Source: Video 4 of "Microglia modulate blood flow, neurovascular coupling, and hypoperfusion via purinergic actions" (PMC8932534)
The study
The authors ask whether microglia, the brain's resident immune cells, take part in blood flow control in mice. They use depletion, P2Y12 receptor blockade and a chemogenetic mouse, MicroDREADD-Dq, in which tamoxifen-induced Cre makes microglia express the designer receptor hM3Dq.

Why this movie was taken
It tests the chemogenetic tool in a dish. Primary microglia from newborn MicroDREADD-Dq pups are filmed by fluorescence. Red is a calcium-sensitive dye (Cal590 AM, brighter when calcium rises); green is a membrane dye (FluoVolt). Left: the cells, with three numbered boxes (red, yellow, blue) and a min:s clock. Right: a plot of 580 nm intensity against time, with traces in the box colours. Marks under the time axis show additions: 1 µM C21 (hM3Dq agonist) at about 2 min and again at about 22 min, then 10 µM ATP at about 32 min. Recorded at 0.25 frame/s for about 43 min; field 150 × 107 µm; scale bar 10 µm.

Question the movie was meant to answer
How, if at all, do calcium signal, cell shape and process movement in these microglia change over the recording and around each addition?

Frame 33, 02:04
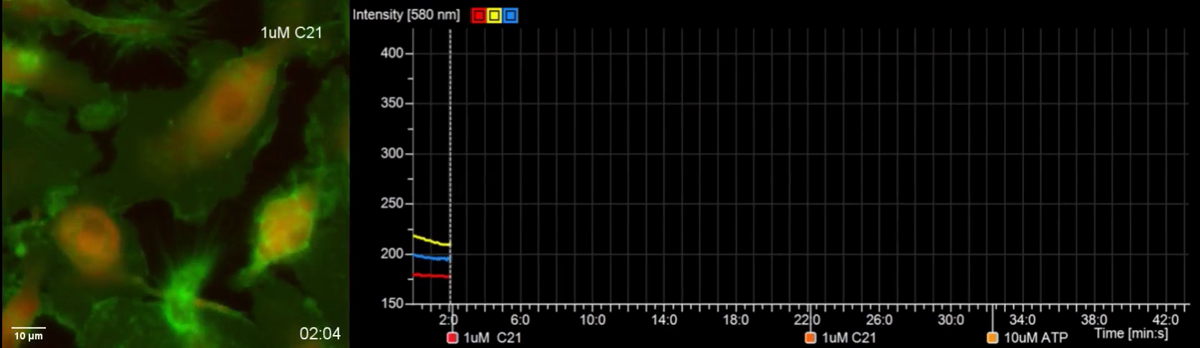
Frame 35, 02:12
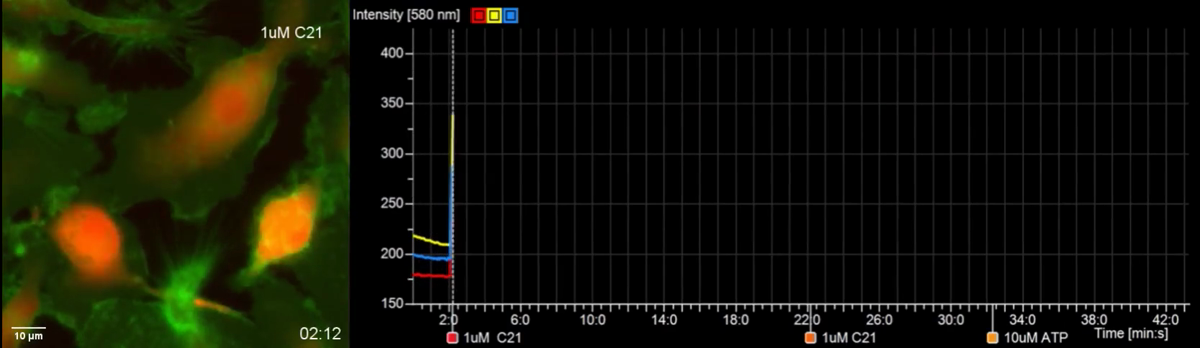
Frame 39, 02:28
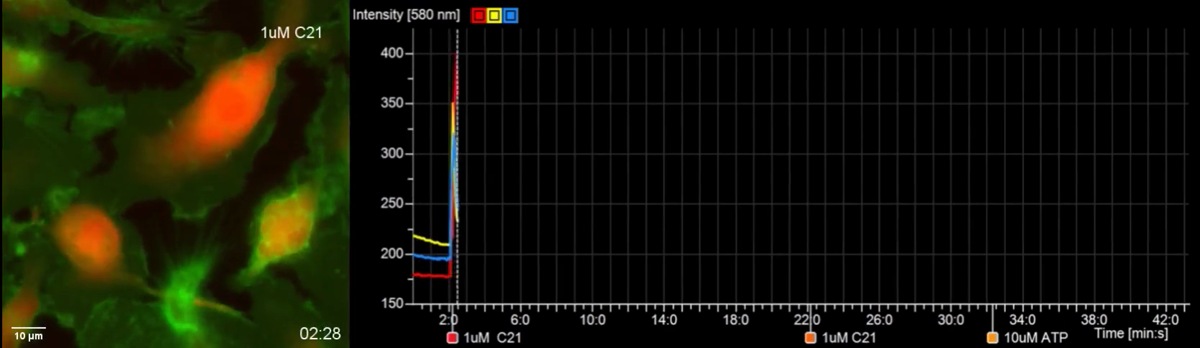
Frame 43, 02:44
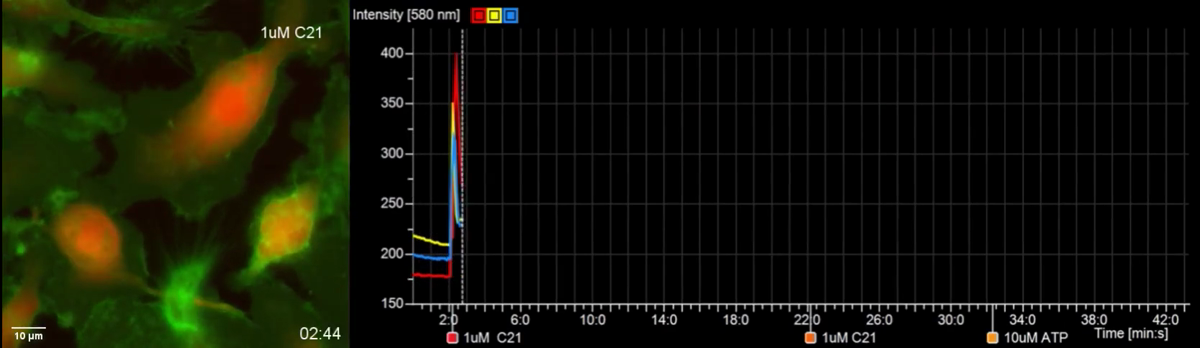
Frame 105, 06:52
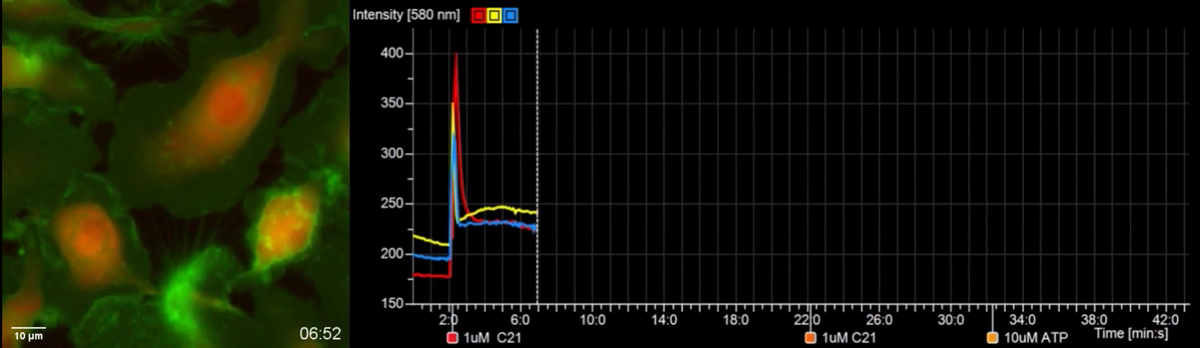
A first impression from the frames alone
C21 and ATP sort the cells into complementary groups. Seen: field-edge bodies stay silent through two C21 doses but brighten strongly and briefly with ATP, while the C21 responders barely answer ATP. Inference: the silent cells probably lack functional hM3Dq. The responders' weak ATP answer could be heterologous desensitisation or store depletion. A further possibility is that hM3Dq-bearing and non-bearing cells differ in purinergic receptor expression or activation state before any drug. If prior Gq drive suppresses purinergic responses, it matters for a tool used to study P2Y12-dependent functions.

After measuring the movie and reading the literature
Cells first driven by C21 barely answer ATP
Three microglia that responded to the designer drug gave only small calcium responses to ATP half an hour later, while four neighbours in the same dish that had ignored the drug responded more strongly, as the source paper already reports for larger numbers of cells.

The decisive control, ATP before C21 in hM3Dq-positive cells, is absent from this movie and from the paper passages and figures I read, so the cause stays untested.

The observation itself is real. In the red calcium channel, 3 of 3 cells that rose at the first C21 (by 81-150% of baseline) gave smaller ATP rises (5-26%) than 4 of 4 C21-silent bodies (46-231%). Difference maps show near-complementary cells and control windows are nearly empty. Drift does not explain it, nor does bleaching, since a silent cell that lost baseline still answered strongly. Several facts narrow the claim. The split is graded, all three responders answer ATP above noise, the upper-left body is only moderately stronger than cell 3, and in raw grey levels the two are close. The bottom-right body has an ambiguous first-C21 signal beside the clock. All silent bodies are cut by the field edge.

The source paper already reports the result. It says that C21 markedly impaired ATP responses and plots 64 hM3Dq-positive and 73 negative cells in Fig. 4 e-f and Fig. S2. The movie adds only that both kinds sit in one field.

The likely reading is that silent cells lack functional hM3Dq and that earlier Gq drive blunts later ATP calcium signals. Both are inferences. Among responders the ATP answer has the same order as the second C21 answer, hinting at a shared downstream loss, but the first C21 answer has another order and three cells prove nothing. A pre-existing purinergic difference stays open.

One lead goes beyond the paper. FluoVolt is a voltage-sensitive dye (established knowledge), though the legend calls it a membrane label. Its signal steps up at ATP in 7 of 7 somata, including all three C21 responders, and in 3 of 4 lamella regions. At C21 the responder somata step by at most 1.3 grey levels, although red roughly doubles. The rise fades to almost nothing deep in the gaps between cells, so it belongs to the cells. This could mean that ATP still depolarises cells whose calcium answer is blunted; ATP is known to depolarise microglia through P2X4. Against it stand one dish, no calibration, no vehicle or P2X block, small drifts in some gap and lamella regions at the second C21, and a possible direct effect of ATP on the dye. I give it 0.4. The main finding is confirmed, already published, and of low novelty.

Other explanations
1. hM3Dq+ cells had weaker purinergic calcium responses before any drug (about 20%). For: no ATP-first control. Against: only the weak three-cell ordering. 2. Dye bleaching or loss flattens responders (under 5% as main cause). For: red baselines fall, cell 2's most after the first C21. Against: silent bottom-left also falls (99 to 71) yet rises by 1.93 of baseline with ATP. 3. ATP did not reach the central cells (under 5%). Against: cell 3 red and green in 7 of 7 somata step at frame 483, like the edge cells. 4. Display compression (under 5%). Against: ATP peaks lie well below saturation and the movie's own plot shows the same small ATP peaks in cells 1-3. 5. Receptor-level heterologous desensitisation versus store depletion: both fit and are untested here.

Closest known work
PMC8932534 (opened) is the nearest: same tool, drugs, order and result, quantified. Left as new: both cell groups seen in one field, and the green ATP step. PMC7540709 (opened by keyword): ATP depolarises microglia through P2X4, and depolarisation lowers calcium entry; no DREADD. PMC8069983 (opened by keyword): Gq-DREADD in CX3CR1 microglia for pain; no ATP-after-Gq test in the passages returned. PMC13451549 (opened by keyword): Gq in microglia before stroke; nothing on ATP desensitisation in the passage returned. PMC5083710 (abstract in search only): store-operated entry and purinergic calcium in BV-2 cells.

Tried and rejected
Clock-overlapping bottom-right region: digit changes drive it, replaced by a narrower one. Drift: none at additions. Bleed-through of red as source of the green step: rejected. Added haze and lamp change: rejected by the gap-depth profile and cell 2, though display non-linearity is not calibrated. Median-based noise for the green step: dropped in favour of means. Video 5 as a repeat: no ATP step.

